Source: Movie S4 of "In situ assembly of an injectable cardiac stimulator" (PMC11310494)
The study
The authors develop a mixture of a conductive polymer (A5) and a monomer (ETE-BuSA) that is placed at the heart and treated with a 1 V bias to form a dark electrode called eBICS. They test it as a relay for electrical pulses in zebrafish and chicken embryo hearts.

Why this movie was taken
It is the control without eBICS for the chicken heart experiments. A heart dissected from a chicken embryo (about embryonic day 14 according to the methods) lies in a dish of Howard Ringer's solution, with metal electrodes for delivering pulses. The methods give 4 V square pulses, 10 ms wide, from a Grass S48 stimulator; the pulse rate for this movie is not stated. It is a single colour view with no stain or fluorescent marker. An electrode's position relative to the heart differs between the first and last frames. No clock or scale bar is seen in those frames, and playback speed is not stated.

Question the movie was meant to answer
Without eBICS, how does the heart beat when pulses are delivered through metal electrodes, and does electrode position matter?

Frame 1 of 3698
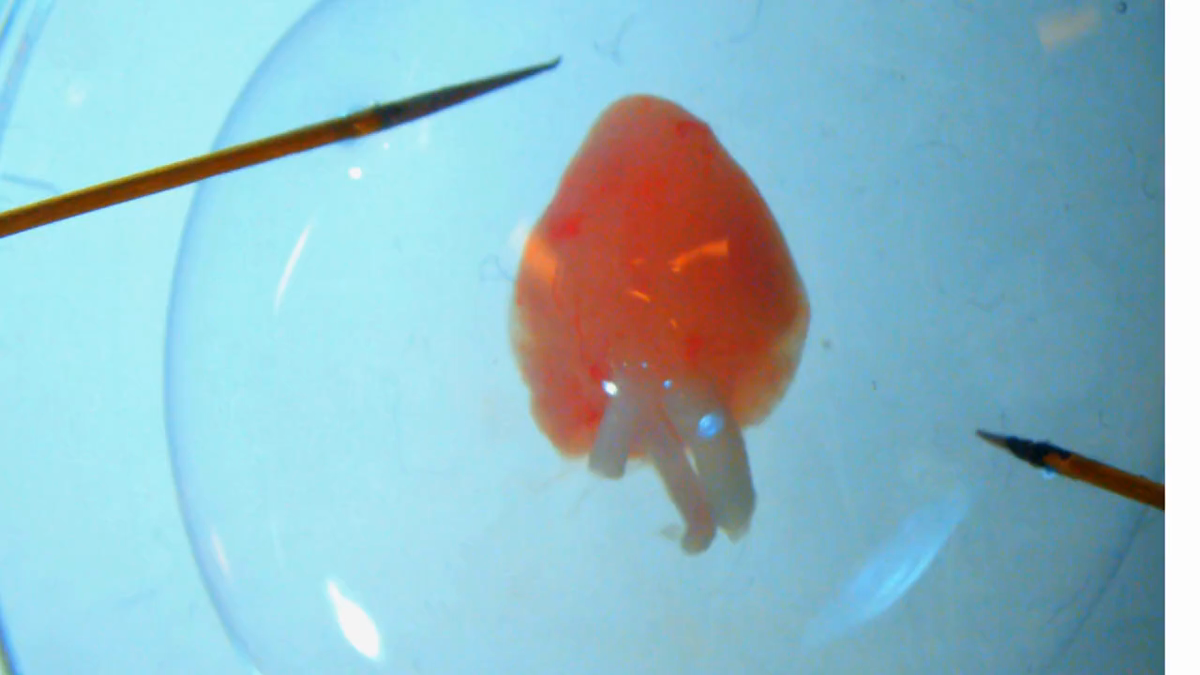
This is a whole chicken embryo heart, cut free of nerves and circulation but able in principle to beat on its own, because its rhythm is myogenic. By about day 14 the chicken heart is known to have four chambers. Pacemaker cells near the venous inflow fire spontaneously, the impulse crosses the atria, and after a delay it spreads through the ventricles by conduction fibres and gap junctions. In each myocyte, sodium and then calcium entry triggers further calcium release and contraction.

Here the ventricles taper to an apex pointing away from the pale, cut great arteries, which leave the base as thick-walled stumps. Haemoglobin in retained blood probably gives the muscle much of its contrast, and fine vessels on the surface are likely coronaries. The paler lobes flanking the base may be atria.

The experiment asks whether metal electrodes alone can capture this muscle. A pulse must depolarise enough myocytes to threshold, outside their refractory period, to launch a propagated beat. Neither tip touches the heart: one lies off the apex, the other well away from the base, so Ringer's solution must carry the current and much of it should bypass the tissue. The heart looks intact, but one still frame cannot show whether it is beating, contracted or relaxed, or receiving pulses.

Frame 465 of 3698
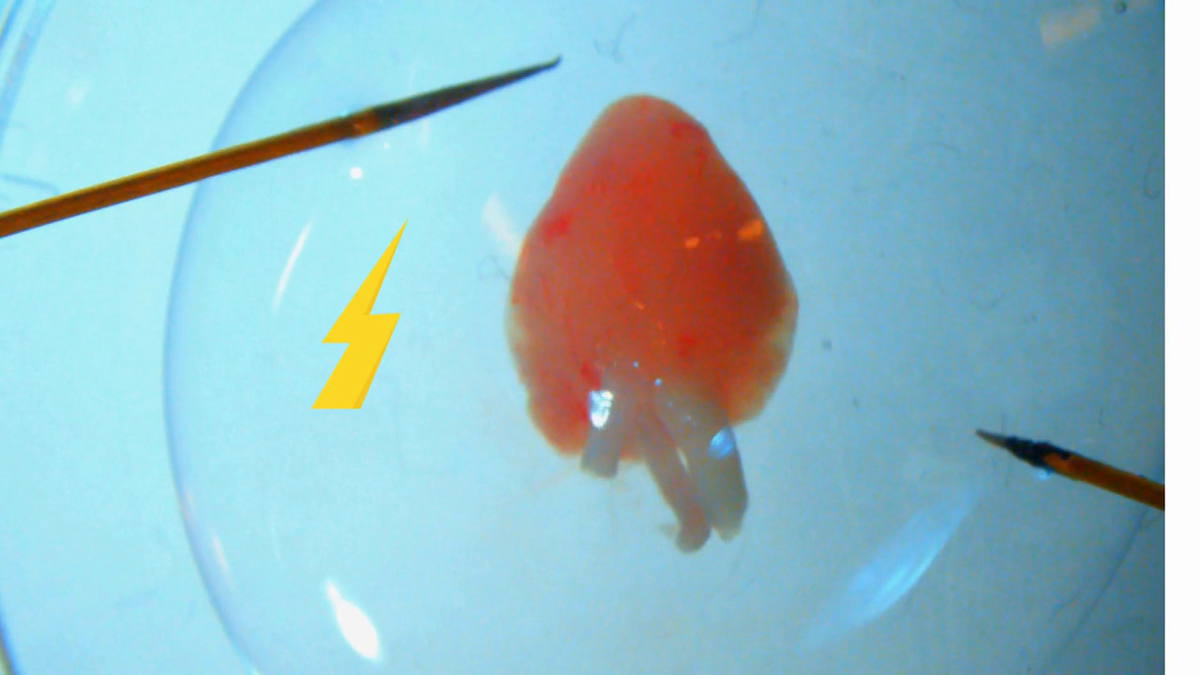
The heart is beating on its own slow rhythm, and the contraction now under way is probably one more spontaneous beat rather than a captured one. Two full beats came before the authors' stimulation symbol, near frames 36 and 211. The symbol appears near 344, and the ventricles then stay relaxed for about 120 frames before this contraction begins.

It has the same form as the unpaced beats. The ventricles become several per cent narrower while their length hardly changes, the wall facing the base electrode draws inward, and the artery stumps shift with the base. The electrodes stay still, so the muscle itself is moving. Pacemaker cells near the venous inflow have probably fired, gap junctions have spread the impulse, and calcium release is shortening the myocytes.

A captured heart should contract soon after pulses start and keep doing so. With both tips in the Ringer's solution and neither on the tissue, most of the current probably bypasses the myocytes, leaving them below threshold. The individual pulses are not visible, so a single captured beat cannot be excluded, but the long delay argues against it.

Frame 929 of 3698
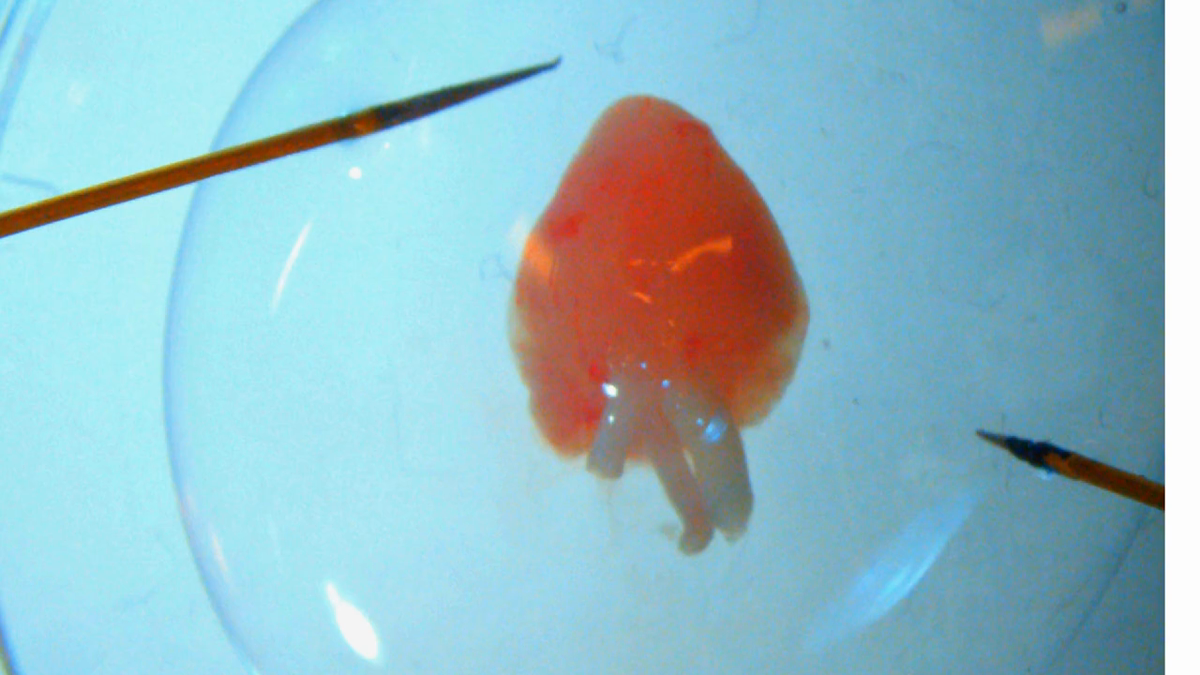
The ventricles relax soon after the contraction and then stay at rest for the remainder of the marked stimulation, so the heart is not following pulses. That contraction peaks near frame 470 and is over within about 30 frames. No other beat occurs before the symbol disappears near 640, giving one beat in roughly 300 frames of marked stimulation.

After the symbol has gone, the heart beats three times without it, near 757, 834 and 876. These beats narrow the ventricles by about the same amount as the one under the symbol, so the muscle is excitable and contractile; the distant electrodes simply do not seem to bring it to threshold. In heart muscle generally, potassium currents end each action potential and calcium is pumped back or exported, which fits the full return to the resting outline each time.

Before the beat near 757, the base and artery stumps give a small tug about 14 frames ahead of the ventricular narrowing. This is probably atrial contraction followed by the atrioventricular delay. The gaps between beats are uneven, from about 40 to almost 290 frames, so the intrinsic rhythm is slow and irregular.

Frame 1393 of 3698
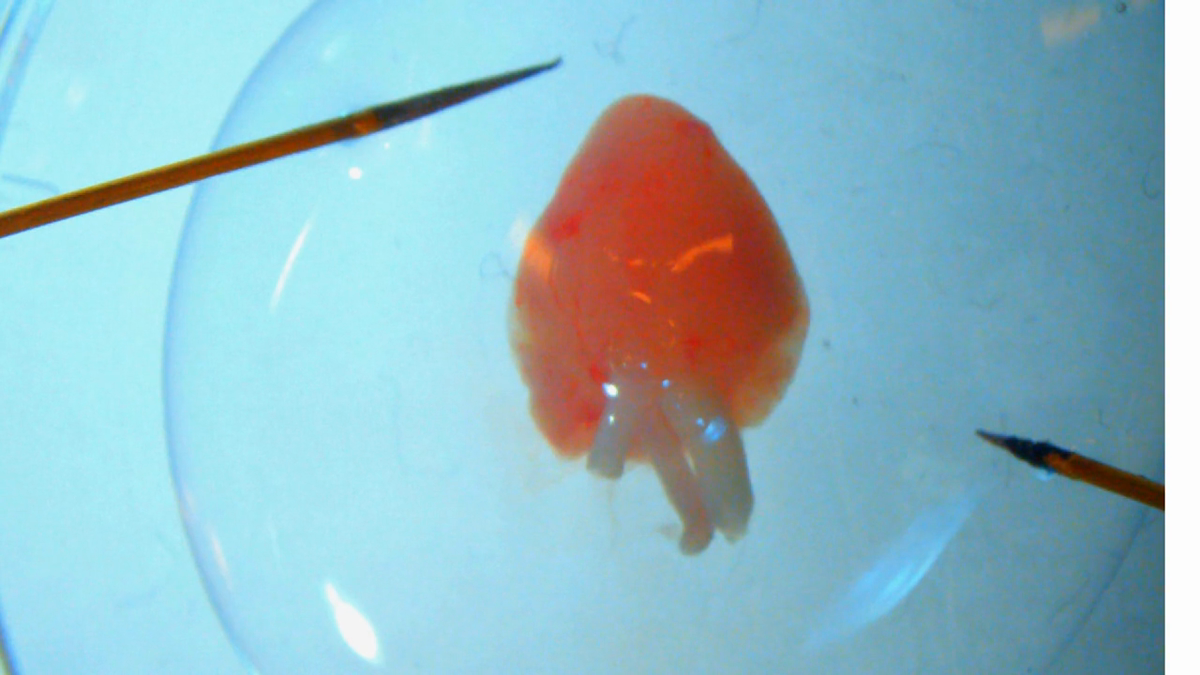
The heart beats once on its own in this stretch and is otherwise quiet. With no stimulation symbol showing, the ventricles narrow by about five per cent near frame 1149, the artery stumps shift, and the outline is back at rest by about 1175. Both electrodes stay put, so the tissue itself moved.

The beat again comes in two steps: a small movement first, then the larger ventricular narrowing about 14 frames later. Pacemaker cells near the venous inflow probably excited the atria first, and the impulse then reached the ventricles after a conduction delay, as expected of a myogenic heart.

The pause since the preceding beat is about 270 frames, and the heart is still at rest by frame 1393. Such long diastolic pauses suggest slow pacemaker firing, or impulses that often fail to leave the pacemaker or atria, although no separate small atrial movements stand out between beats. The single contraction under the symbol fits this sparse spontaneous rhythm. Electrode position is still untested, since neither tip has moved.

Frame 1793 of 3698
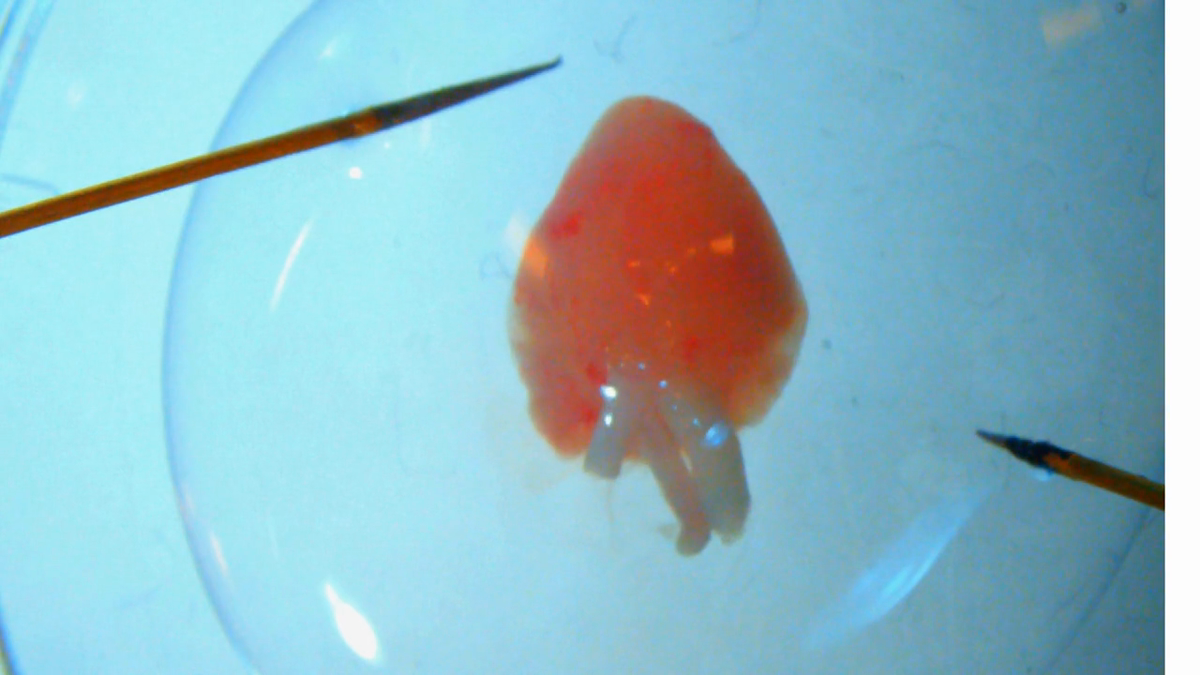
The heart makes two more spontaneous beats with no stimulation symbol showing, near frames 1506 and 1772, and is now at the end of the second. In both, the ventricles narrow by about four per cent, the wall facing the base electrode draws in, and the artery stumps shift. A small movement again comes first, probably the atria, before the larger ventricular contraction. Both electrodes stay still, and the outline returns to rest between the beats.

Pacemaker tissue has probably recovered slowly and fired again, each impulse driving a cycle of calcium release and shortening. These are complete ventricular beats of the same size as the one seen under the symbol.

The gaps are long and uneven: about 360 frames before the first of these beats and about 270 before the second. With nine beats so far in nearly 1,800 frames, the unpaced heart averages about one beat per 200 frames. This is the baseline against which paced beats must be judged, and one beat in 300 frames of marked stimulation did not exceed it.

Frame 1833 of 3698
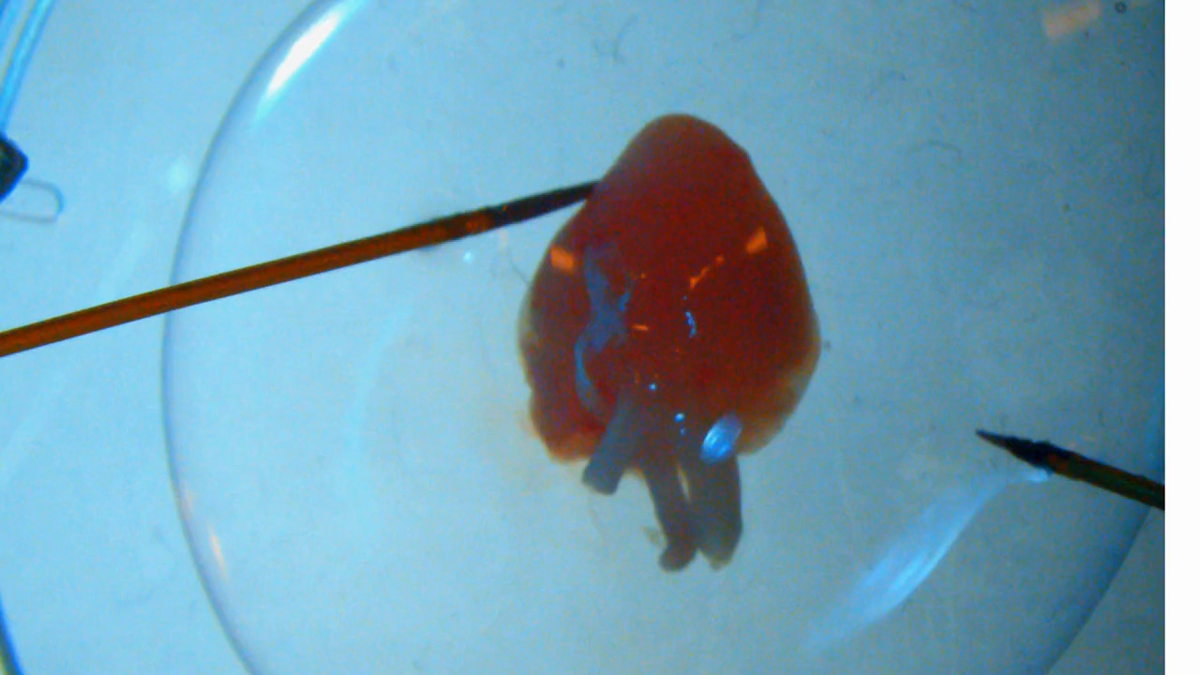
The heart is pushed rather than beating here: the experimenter brings the electrode near the apex against the ventricular wall. The heart holds its outline while the tip starts to move, then shifts and pivots as a unit once the tip arrives, its apex swinging away from the electrode and its artery stumps the opposite way. That is passive displacement of soft, unanchored tissue. The muscle's darker look comes from dimmer lighting, not lost blood.

The tip now appears to touch the ventricle. Contact should raise current density in nearby myocytes, since less current bypasses the tissue through the Ringer's solution, so a pulse could reach threshold more easily. Pressing can also open stretch-activated channels and trigger ectopic beats in hearts generally, but none is evident, and no stimulation symbol shows.

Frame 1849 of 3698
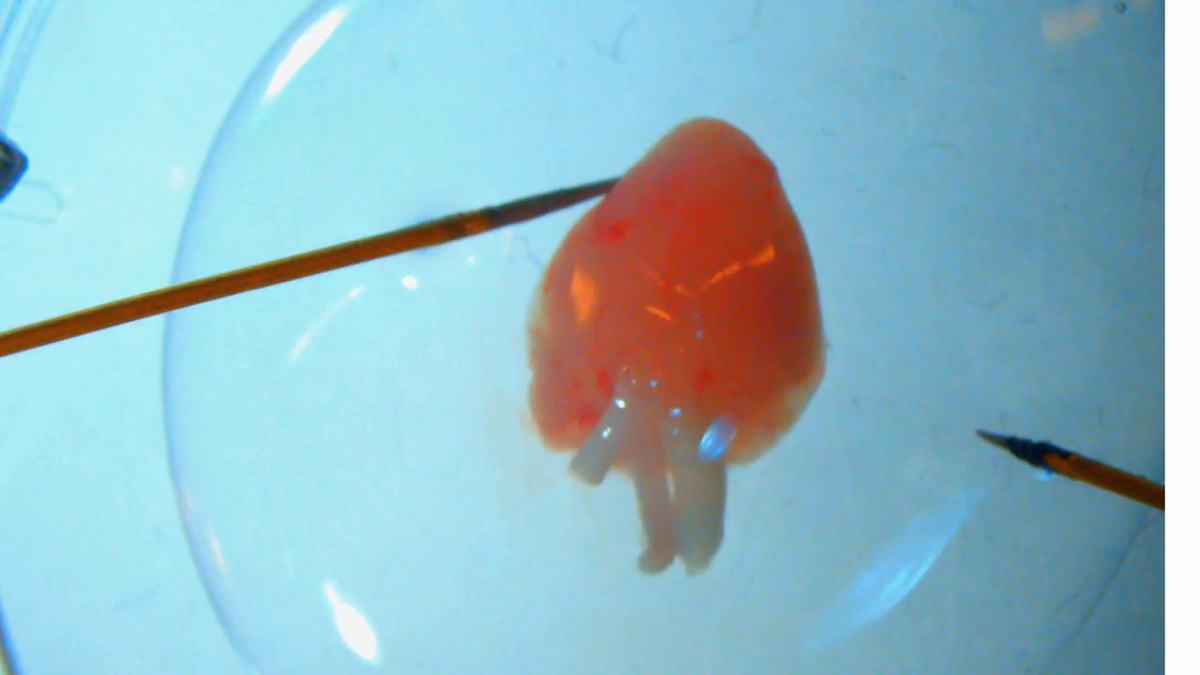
The heart is still being moved passively, with no clear beat of its own. The electrode advances a little further against the ventricular flank near the apex, and the apex swings away from it while the artery stumps swing the opposite way. The ventricles keep nearly the same length and width, and the gap between two stumps narrows, so the heart probably pivots and rolls slightly rather than shortening its muscle. A small contraction hidden within this movement cannot be excluded.

The muscle's return to a paler tone follows the brighter lighting, which supports the earlier view that its darkening was not blood loss. The small red patches now easier to see on the surface are probably retained or leaked blood, not new injury.

Sustained pressure suggests real contact, although the tip could lie partly beneath the wall. Nearby myocytes should now receive more of any pulse, but no stimulation symbol shows, so capture at this position is untested.

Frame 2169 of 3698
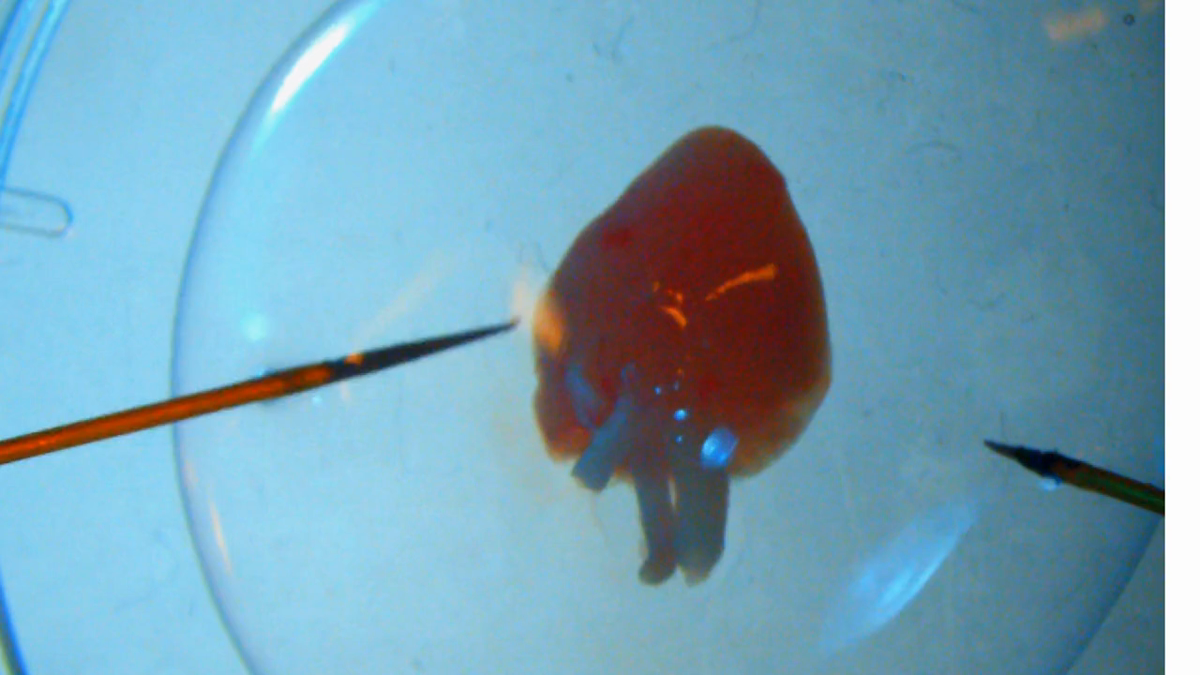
With the electrode resting still against the ventricle near its apex, the heart beats four times in quick succession. Contractions peak near frames 1912, 1961, 2010 and 2042: the ventricles narrow, the basal wall draws in, and the artery stumps shift, with a return toward rest after each. The gaps are about 50, 50 and 30 frames, far shorter than the average of about 200 before contact. The run then stops, and the heart is quiet for roughly 100 frames with the tip still in place.

Contact with the tip is the obvious difference. Pressure could have opened stretch-activated channels and triggered ectopic beats; local indentation can excite isolated rabbit ventricle, and mechanical capture there fades after a number of cycles (PMC5400084), although that pressing was rhythmic and this tip is still. Unmarked test pulses would explain the even spacing as well, because less current should bypass the myocytes at a touching tip. A burst from the heart's own pacemaker is possible too: two earlier beats were only about 40 frames apart.

The experimenter then withdraws the tip and brings it toward the flank nearer the base, just short of the wall. The unanchored heart stays nearly in place, and its darker tone reflects dimmer lighting. With no stimulation symbol, pacing from either contact remains unmarked.

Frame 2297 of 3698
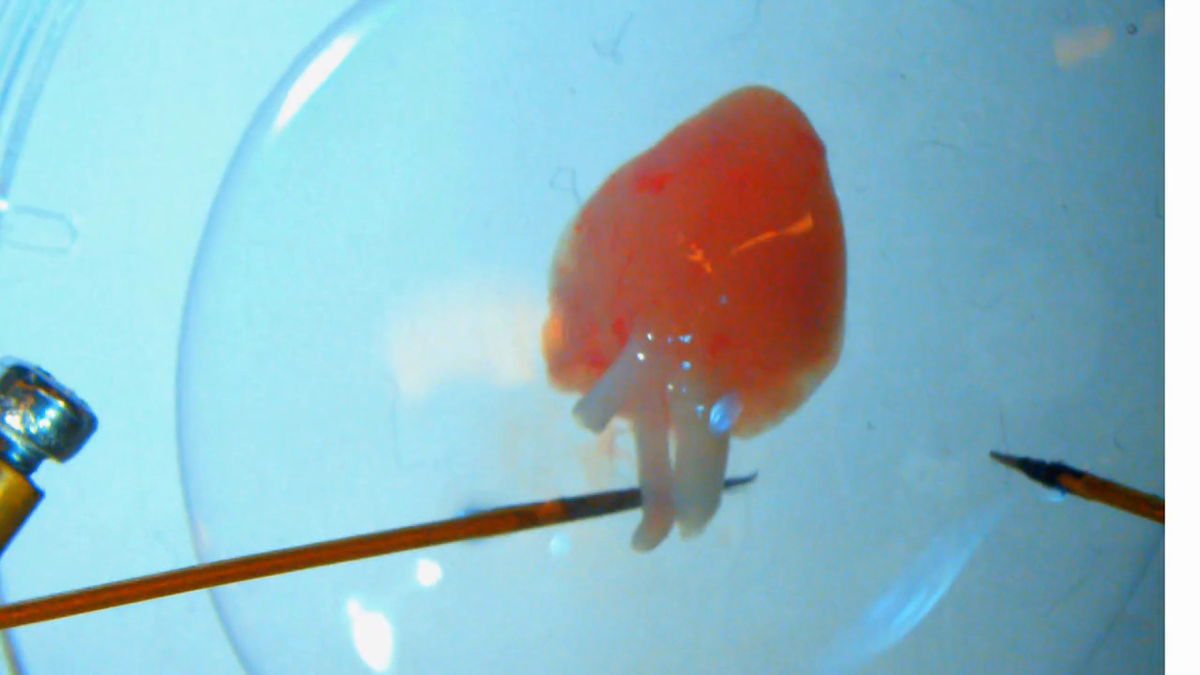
The heart is moved passively, and no beat can be separated from the handling. As the experimenter slides the electrode in from the flank toward the great-artery stumps, the unanchored organ shifts in the direction of its apex. It settles with the shaft crossing beneath the stumps and the tip just beyond them, and it holds that shape for several views.

The electrode is then pulled back until its tip catches the base near the stumps. The whole heart tilts with it, stumps and apex together, and its outline looks more angular. As the electrode returns beneath the stumps, the heart swings back to its resting pose. The change follows the tip in both directions, so tilting of a loose organ explains it better than shortening of the myocytes.

The tip now lies beside vessel walls, whose smooth muscle and elastic tissue should not relay an impulse quickly as ventricular myocardium does. It is also closer to the other tip, so much of any pulse could pass through Ringer's solution alongside the base. Capture may therefore be harder here, but no stimulation symbol shows. The paler muscle again follows brighter lighting.

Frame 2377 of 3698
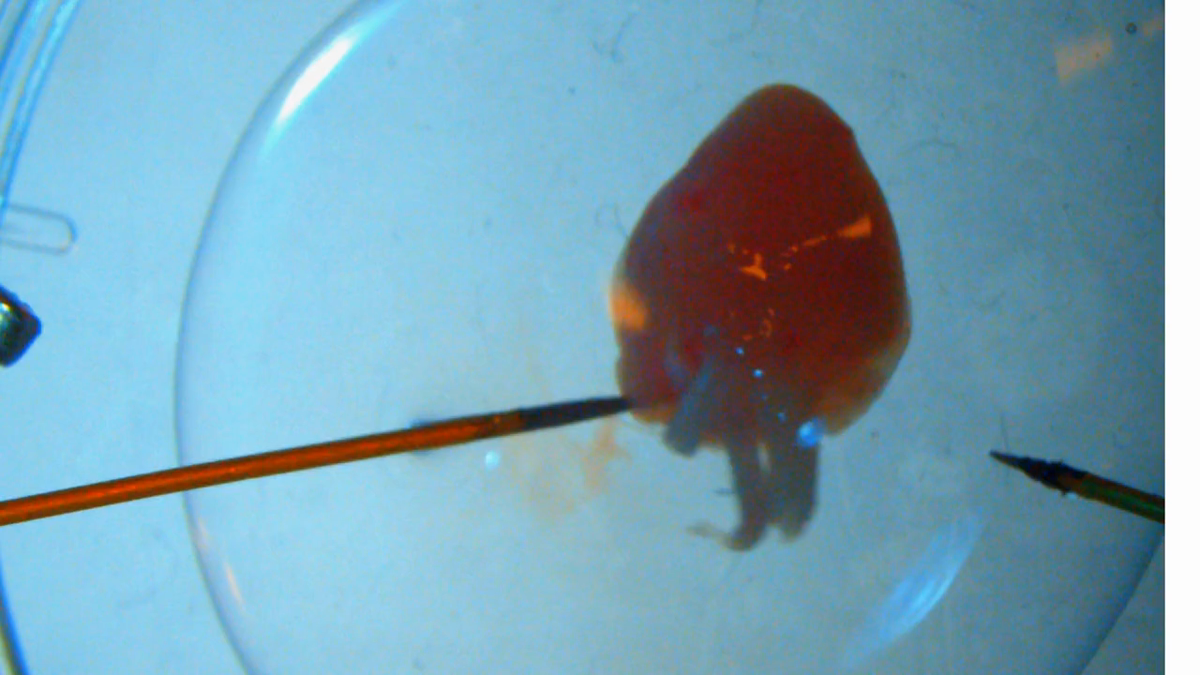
The heart first lies still, then is turned passively. While the shaft rests beneath the artery stumps, the ventricles keep one outline for about 40 frames, so this contact provokes no visible beat. After the electrode withdraws and meets the flank near the base, the whole organ pivots steeply, stumps and apex together, then swings most of the way back and moves away from the electrode. Muscle shortening could not rotate the organ this far, so the push does the work and the tissue shows no anchorage.

In the last view, the ventricles look more angular. Because the tip is pressing and the pose is still changing, roll or indentation explains this at least as well as a contraction, and no separate beat can be read from it.

The tip now appears to press on the basal wall, possibly atrial tissue, rather than lie beside vessels. Excitable myocytes should therefore be nearer the current, but with no stimulation symbol, capture remains untested. The faint reddish material near the base stays behind in the dish as the heart turns, so it is probably leaked blood. The darker muscle follows dimmer lighting.

